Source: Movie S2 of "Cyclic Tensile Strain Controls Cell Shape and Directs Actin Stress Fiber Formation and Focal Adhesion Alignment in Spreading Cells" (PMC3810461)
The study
The authors seed NIH3T3 mouse fibroblasts on fibronectin-coated elastic PDMS membranes, start uniaxial cyclic stretching at the same time, and follow cell shape, actin and cell-matrix adhesions while the cells attach and spread. They vary the stretching frequency, compare with unstretched membranes, and test drugs against myosin II and microtubules.

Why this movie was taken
It is the fluorescence live imaging of a stretched cell; another movie shows the unstretched control. One cell is filmed, transiently transfected with LifeAct-GFP (green, filamentous actin) and mCherry-vinculin (red, cell-matrix adhesion sites). No drug is described for this experiment. Stretch is 8% amplitude at 3 Hz, along the horizontal double-headed arrow. Single panel; the first frame is a title card without a cell. Images were acquired every 2 min, but the file has only 30 frames, so use the printed clock (minutes; last frame 166 min). No scale bar is visible in the frames supplied.

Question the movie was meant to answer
How do cell shape, actin bundles and adhesion sites develop over time in a freshly seeded cell under cyclic stretch, and how are they arranged relative to the stretch axis?

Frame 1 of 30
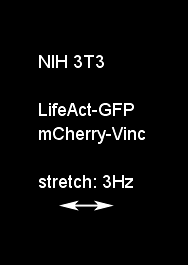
A freshly seeded NIH3T3 fibroblast has to build its attachment to the world from nothing. Its integrins bind fibronectin on the membrane, Arp2/3- and formin-driven actin polymerization pushes the edge outward, and small nascent adhesions form beneath that edge. Where myosin II pulls on actin linked to these sites, talin unfolds and recruits vinculin, which strengthens the link to actin; adhesions that bear load can grow, while bundled actin matures into stress fibres between them. LifeAct-GFP will report filamentous actin, and mCherry-vinculin the adhesions that engage it.

Here the substrate also pulls back, by 8% three times per second along the marked axis. In other work, already spread fibroblasts under fast cyclic strain usually turn their stress fibres away from the stretch direction, probably because fibres and adhesions along that axis see the largest, fastest load changes and are destabilized. This experiment asks something earlier: whether stretch shapes the cytoskeleton while it is first being assembled, before there is an established architecture to reorient.

This opening card shows only the cell line, the two reporters and the stretch axis, so the cell's starting shape, actin and adhesions cannot yet be judged.

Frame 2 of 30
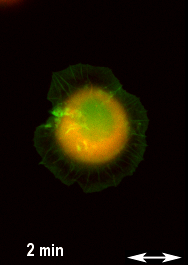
The fibroblast is spreading almost isotropically: a thin actin lamella surrounds a still-rounded body, with no clear elongation relative to the stretch axis. Fine actin bundles radiate through this skirt on nearly every side, many ending at small points on the edge. They are probably filopodia-like bundles embedded in an Arp2/3-driven network, coupling the advancing edge to the cortex rather than acting as contractile stress fibres spanning the cell.

Most vinculin is still a diffuse cytoplasmic pool in the thick body and largely absent from the nucleus, which small LifeAct-GFP enters. No distinct vinculin plaques stand out in the lamella, so its adhesions are probably nascent, although glare from the body could hide faint ones.

On one flank, dense actin fills a notch between lamellar sectors, perhaps a ruffle or local retraction. The notch lies roughly along the stretch axis, but one frame cannot tie it to strain. Such a broad skirt suggests that spreading began before this 2 min time point.

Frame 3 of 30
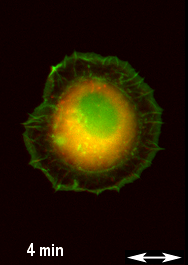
The fibroblast is still spreading on nearly every side, adding over a third to its area in about 2 min, and its lamella is now dividing into two zones. A narrow, actin-rich rim, probably an Arp2/3-driven lamellipodium, surrounds a sparser band crossed by short bundles. Fine actin arcs curve around the base of the thick body; they may come from rim actin carried inward by retrograde flow and compacted by myosin II, though one interval cannot show the flow. The long radial bundles have largely given way to short spikes at the edge.

The edge advanced by similar amounts on both flanks facing the stretch axis and on one perpendicular side, and lagged only on the other, so the outline remains close to round. Strain has not yet imposed a direction. The dense actin in the notch has dispersed and the notch is now shallow, favouring a transient ruffle or local fold over lasting retraction.

Besides a few spots next to the body, vinculin now forms faint, short streaks at many edge spikes, clearest at one bright actin corner. Most of the equally bright actin between spikes lacks a matching vinculin signal, so these are probably nascent adhesions rather than leakage from LifeAct. None yet anchors a stress fibre.

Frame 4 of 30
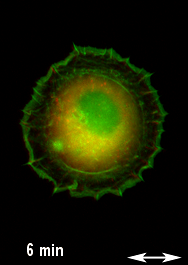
The fibroblast is closing the gap in its spreading front and starting to organize actin behind it. The lamellipodium has filled the former notch with a continuous, spike-studded rim, so that defect was temporary, and polymerization could proceed there despite the strain. Spreading has already slowed, adding about 12% to the area, and the edge advanced by similar small amounts along and across the stretch axis; the cell is still nearly round, with no sign that strain favours one direction.

Between rim and body, thin actin filaments now run parallel to the nearby edge, and the arcs around the body are sharper. This fits rim actin being swept inward and bundled by myosin II into transverse arcs, which here follow the cell's contour rather than one strain-defined direction. On the lower side, a rim segment has folded or pulled inward, probably where adhesion is weak.

Vinculin now forms a short streak beside a radial actin bundle at the former bright corner, suggesting an adhesion beginning to bear load, and the faint streaks at spikes around the rest of the edge have become more distinct. The bright inner arc carries almost no matching vinculin, so the edge streaks are not simply actin signal leaking across.

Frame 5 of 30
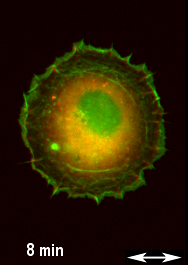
The fibroblast's spreading is losing speed all round: it gains only about 6% in area, half the previous gain, as the fast, protrusion-driven phase winds down. The mean advance is nearly the same along and across the stretch axis; only the furthest points on the two perpendicular sides reach out a little more, so the cell remains nearly round and shows no clear strain bias. The slowing is nonetheless patchy. On one flank facing the axis the lamellipodium has narrowed and part of the edge has slipped inward, leaving a radial actin bundle projecting beyond it. There, retrograde flow and contraction probably outpaced polymerization while the bundle's tip stayed attached.

The folded lower rim has smoothed out, so that defect was also temporary. Behind the edge, actin arcs are denser above and below the body, continuing the inward assembly of transverse arcs.

Short vinculin streaks now line up with radial actin bundles at several edge sites, consistent with early load-bearing adhesions, although a changed background prevents comparing their brightness. The compact actin focus beside the body has sharpened but lacks matching vinculin, so it is probably not a focal adhesion.

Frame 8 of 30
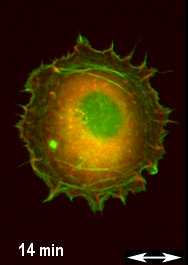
The fibroblast is shifting from a smooth, protrusion-led front toward one shaped by contraction between fixed points. Its broad rim thinned stepwise and became scalloped: actin spikes stayed out or lengthened, while several stretches of edge between them sank inward. Vinculin streaks at many spike bases suggest that adhesions hold these sites while myosin II tension draws in the intervening edge, probably aided by weaker local polymerization.

Behind the edge, diffuse arcs have coalesced into thicker bundles above and below the body. The upper bundle now joins the persistent vinculin streak at the former actin corner, which stayed nearly in place and so is probably a load-bearing adhesion. That end is becoming anchored, as expected of an arc maturing toward a stress fibre.

These strongest bundles run roughly along the stretch axis, so stretch has not prevented their assembly in that direction. Arcs also curve along the flanks, the spikes point all round, and the cell remains nearly round, so contour still appears to set the layout. Whether these bundles survive the cycling is the next test.

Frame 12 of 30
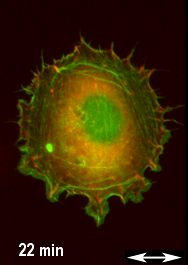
The fibroblast is beginning to build an actin system across the stretch axis. On both flanks, faint contour arcs have given way to closely spaced, straighter parallel fibres, clearest on the flank facing away from the compact actin focus, and by 20-22 min fine strands also cross the nucleus in that direction. Myosin II probably aligns and tightens these filaments.

Bundles along the axis have fared unevenly. The inner ones above and below the body faded, whereas the outer arcs persisted, the upper one still joined to its vinculin-rich corner. This fits selective loss of filaments strained along their length, though ordinary arc turnover or movement out of focus could also dim them.

Protrusion is now local. A lobe perpendicular to stretch lengthened stepwise, with vinculin streaks along its core, suggesting that new adhesions stabilize its advance. Lamella also spread around an existing spike low on one flank, so protrusion is not exclusively perpendicular. The cell is only slightly elongated, so internal fibre alignment seems to be leading the change in overall shape.

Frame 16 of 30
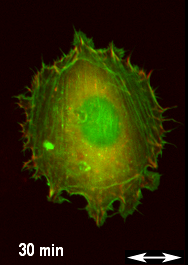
The fibroblast is now narrowing along the stretch axis while holding or gaining ground across it, so its outline is beginning to follow its internal fibres. On the flank beside the compact actin focus, the lamella collapsed mostly between 24 and 28 min. Its lower lobe shrank, with a bright actin fold on the edge midway, leaving spikes with vinculin streaks. Adhesions probably held there while retrograde flow and myosin II tension outpaced polymerization. Meanwhile, new lamella spread around two existing spikes at the upper end, and the opposite lobe held its reach.

Fibres across the stretch axis became denser on both flanks and extended inward toward the nucleus, where some appear as beaded lines, perhaps bundles still assembling. The last inner arc below the body disappeared within minutes, and the outer arcs weakened; the upper one became peaked toward the growing end, as if under tension from there. This strengthens the case for selective loss along the axis, although without the unstretched control, spontaneous polarization remains possible.

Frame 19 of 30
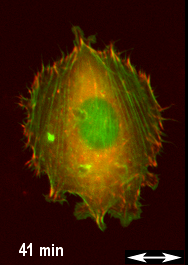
The fibroblast is turning its cross-stretch actin into a continuous, anchored system. On both flanks the fibres are longer and more distinct. They converge on the upper end, and the beaded lines beside the nucleus have become more continuous, as expected if myosin II is joining and tightening short bundles. One fibre running onto the nucleus is in line with a vinculin streak just above it, possibly an adhesion beneath the body.

The last arcs along the stretch axis went differently. The lower one faded by 34 min and is no longer distinct. The upper one peaked further, and by 41 min two oblique bundles meet at the vinculin-rich tip instead. Some arc actin was thus probably redirected into the new fibres, so selective loss is not the whole explanation.

New lamella filled the gaps around the lower central spike, while the flanks, studded with vinculin streaks, held or slipped slightly inward. Protrusion now favours the ends, but the cell is still only modestly elongated.

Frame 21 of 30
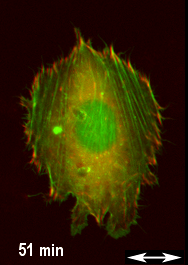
The fibroblast is now extending along its cross-stretch axis mainly from the lower end. Two lamellar lobes grew past the central spike, the far one steadily and the near one narrowing after 46 min, while the spike's thin tip drew back to its vinculin streak. That adhesion probably still holds curved, contractile edge bundles, so polymerization advances beside it. Vinculin streaks in the far lobe point along its growth, as if new adhesions are securing it. At the upper end the lamellar flaps withdrew, leaving a vinculin-lined spike, so protrusion no longer favours both ends equally.

The nucleus has come into line with the fibres: its long axis, about 40° off the perpendicular to stretch early on, now lies within a few degrees of it, with little change in nuclear elongation. Several parallel fibres now cross the nuclear region and may help turn it. Those on the flank away from the actin focus look straighter and more distinct, consistent with myosin II-driven bundling. Maturation is uneven: inner fibres on the other flank are fainter and partly beaded again, through turnover or a focus shift. The focus itself rounded up and moved toward the nucleus, probably carried by inward actin flow. Both flanks, still studded with vinculin, barely moved.

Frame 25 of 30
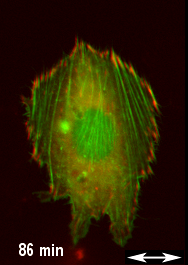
The fibroblast is consolidating its cross-stretch architecture more than spreading. On the flank beside the actin focus, the faint, beaded inner fibres have become long, continuous bundles, so their earlier fading was temporary. The opposite flank's fibres are thicker and better separated, probably through myosin II-driven merging and crosslinking. Many parallel fibres now cross the nuclear region, and vinculin streaks near the nucleus share their direction, suggesting adhesions beneath the body as well as at the edge. Along the upper flanks, vinculin streaks at fibre ends are no longer than before, but edge adhesions are fewer and point more consistently across the stretch, as if those under fibre load are being kept while others turn over.

At the lower end, the far lobe pushed out a broad lamella that had tapered by 76 min; both lobes now hold slightly more reach as narrow, actin-lined extensions. The central spike dwindled and its bright vinculin streak was lost, so that anchor was temporary. The upper spike shortened while the nucleus continued its slow drift toward the lower end. Because the nucleus began nearer the upper end and the cell has grown mainly from the lower one, this drift leaves it almost at the cell's midpoint along the fibres. Recentring, probably by balanced actomyosin or microtubule forces, explains this without front-rear polarity.

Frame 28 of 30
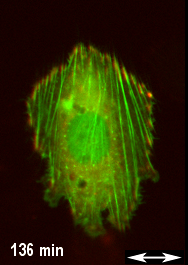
The fibroblast is now remodelling within a set axis rather than elongating further. It draws in slightly at both ends and along the upper flanks, while small lamellae bud from its lower corners, on the far side by 106 min and on the near side by 136 min, so its proportions hardly change. Away from the actin focus, fibres hold much the same number but stand out more strongly, and several now run into the far lower lobe. Myosin II and crosslinkers are probably reinforcing existing bundles. Over the nucleus, fewer lines can be resolved at 136 min, but vinculin is blurred at the same moment, so this may be a shift in focus rather than merging.

Vinculin still caps fibres along the upper flanks, as distinct streaks at 126 min that blur at 136 min. The long streak at one flank corner condenses into a compact spot and neighbouring adhesions become more separate, so individual adhesions are probably turning over without a clear overall loss.

New lamella from the near lobe fills most of the gap between the lower lobes while the far tip retracts. The nucleus moves a little further and sideways by 106 min, then largely stops close to the cell's midpoint along the fibres, as expected if it was recentring. The actin focus instead travels along the fibre direction toward the upper end, then stalls, so inward flow alone no longer explains its motion.

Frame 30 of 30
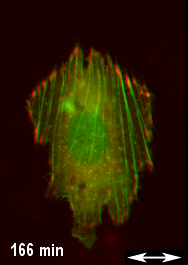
The fibroblast ends as a contractile array fixed across the stretch axis, with protrusion confined mainly to one end. It is also shrinking: its area falls by about 11% between 146 and 166 min as lamella on the lower flanks withdraws, leaving concave edges between anchored fibres, and a cleft deepens at the upper end. Contraction is therefore probably outpacing protrusion over most of the edge. The near lobe is the exception; it lengthened by 146 min, then formed a thin, actin-rimmed fan, probably Arp2/3-driven, while the gap beside it reopened.

Vinculin forms distinct streaks aligned with fibre ends along both flanks, at the flank corners and in the far lobe, as expected of adhesions carrying myosin II tension. They look sharper than at 136 min partly because they are back in focus, but their directions are now the most uniform of the movie. LifeAct dims by roughly 30% across the whole cell between 146 and 166 min, so weaker fibres need not mean disassembly.

Overall, the actin fibres swung across the stretch first, and the adhesions and the outline followed together; elongation stayed modest. This fits strain-guided assembly, but one stretched cell cannot by itself exclude spontaneous polarization.

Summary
A fibroblast spreads when actin polymerization pushes its edge outward and integrin adhesions hold the new ground. Myosin II probably then bundles actin between adhesions that carry load. At 2-8 min this cell stayed nearly round and spread by similar amounts along and across the stretch, with area gains falling from over a third to about 6% per interval; edge-parallel arcs formed, and faint vinculin streaks appeared at spikes. By about 14 min, protrusion had become patchy, vinculin held spikes while the edge sank between them, and the strongest bundles ran along the stretch. By 22 min, straighter parallel fibres ran across it on both flanks, while inner arcs along it were fading. Between 24 and 41 min, one flank drew in and the remaining arcs faded or gave way to oblique bundles. By 51 min, fibres crossed the nuclear region, the nucleus had turned into line with them, and protrusion favoured the lower end. Up to 146 min, the cell mainly remodelled within this axis, its fibres standing out more without a clear fall in number. By 166 min its area had dropped by about 11%; vinculin streaks capped anchored fibres, with one thin lamellar fan at the lower end.

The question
The movie answers the descriptive question clearly for this cell, but attribution to stretch only partly. The cell went from nearly round (frame 4) to about one and a half times longer across stretch than along it (frame 30). Fibres led: overall actin direction changed from along to across stretch at about 22-26 min, when the cell was only slightly elongated (frames 12-14), and was mostly across by frame 21, tilting inward toward the upper end. Adhesions began as faint streaks at spikes pointing all round, had little preferred direction until about 20 min, then turned across stretch together with the outline, finally lining the flanks and ends in line with fibres. In the companion unstretched control, one cell formed edge adhesions at least as fast, but its adhesions stayed mostly radial and its fibres never settled across that same image axis; late fibres and shape were oblique. In the companion phase-contrast movie at 3 Hz, most but not all elongated cells lay nearer the perpendicular by 170 min. Together these favour strain guidance, but with one fluorescent cell per condition spontaneous polarization in this cell cannot be excluded.

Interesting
1. The upper arc became peaked, and by 41 min two oblique bundles met at its vinculin-rich tip. Existing actin may be redirected as well as lost and replaced. In other cells, arcs fuse and mature into anchored stress fibres [PMC4714978]. I am moderately confident in the sequence, less in material transfer. Photoactivated actin in the arc would show where it goes.

2. A compact actin focus without matching vinculin persisted for much of the movie, moved toward the nucleus, then along the fibres until about 126 min, and stalled. It broadened after about 76 min, and at 166 min dimmed along with LifeAct in the whole cell. It could be an actin-coated vesicle, a ruffle remnant or a LifeAct aggregate. Its motion is clear, its identity unknown. Membrane dye, cortactin and phalloidin labelling would help, as would myosin II inhibition.

3. The nucleus turned its long axis from about 40° off the perpendicular to within a few degrees of it between about 12 and 51 min, and drifted toward the lower end until about 106 min, from clearly off-centre to near the cell's midpoint along the fibres. Fibres crossed the nuclear region from 20-22 min. In stretched epithelial cells, perinuclear cap fibres are associated with nuclear reorientation [PMC7596055]; whether these fibres lie above or beneath the nucleus is unknown, so a pull on it is a guess. Optical sections would place the fibres; disrupting nucleus-actin (LINC) links would test coupling.

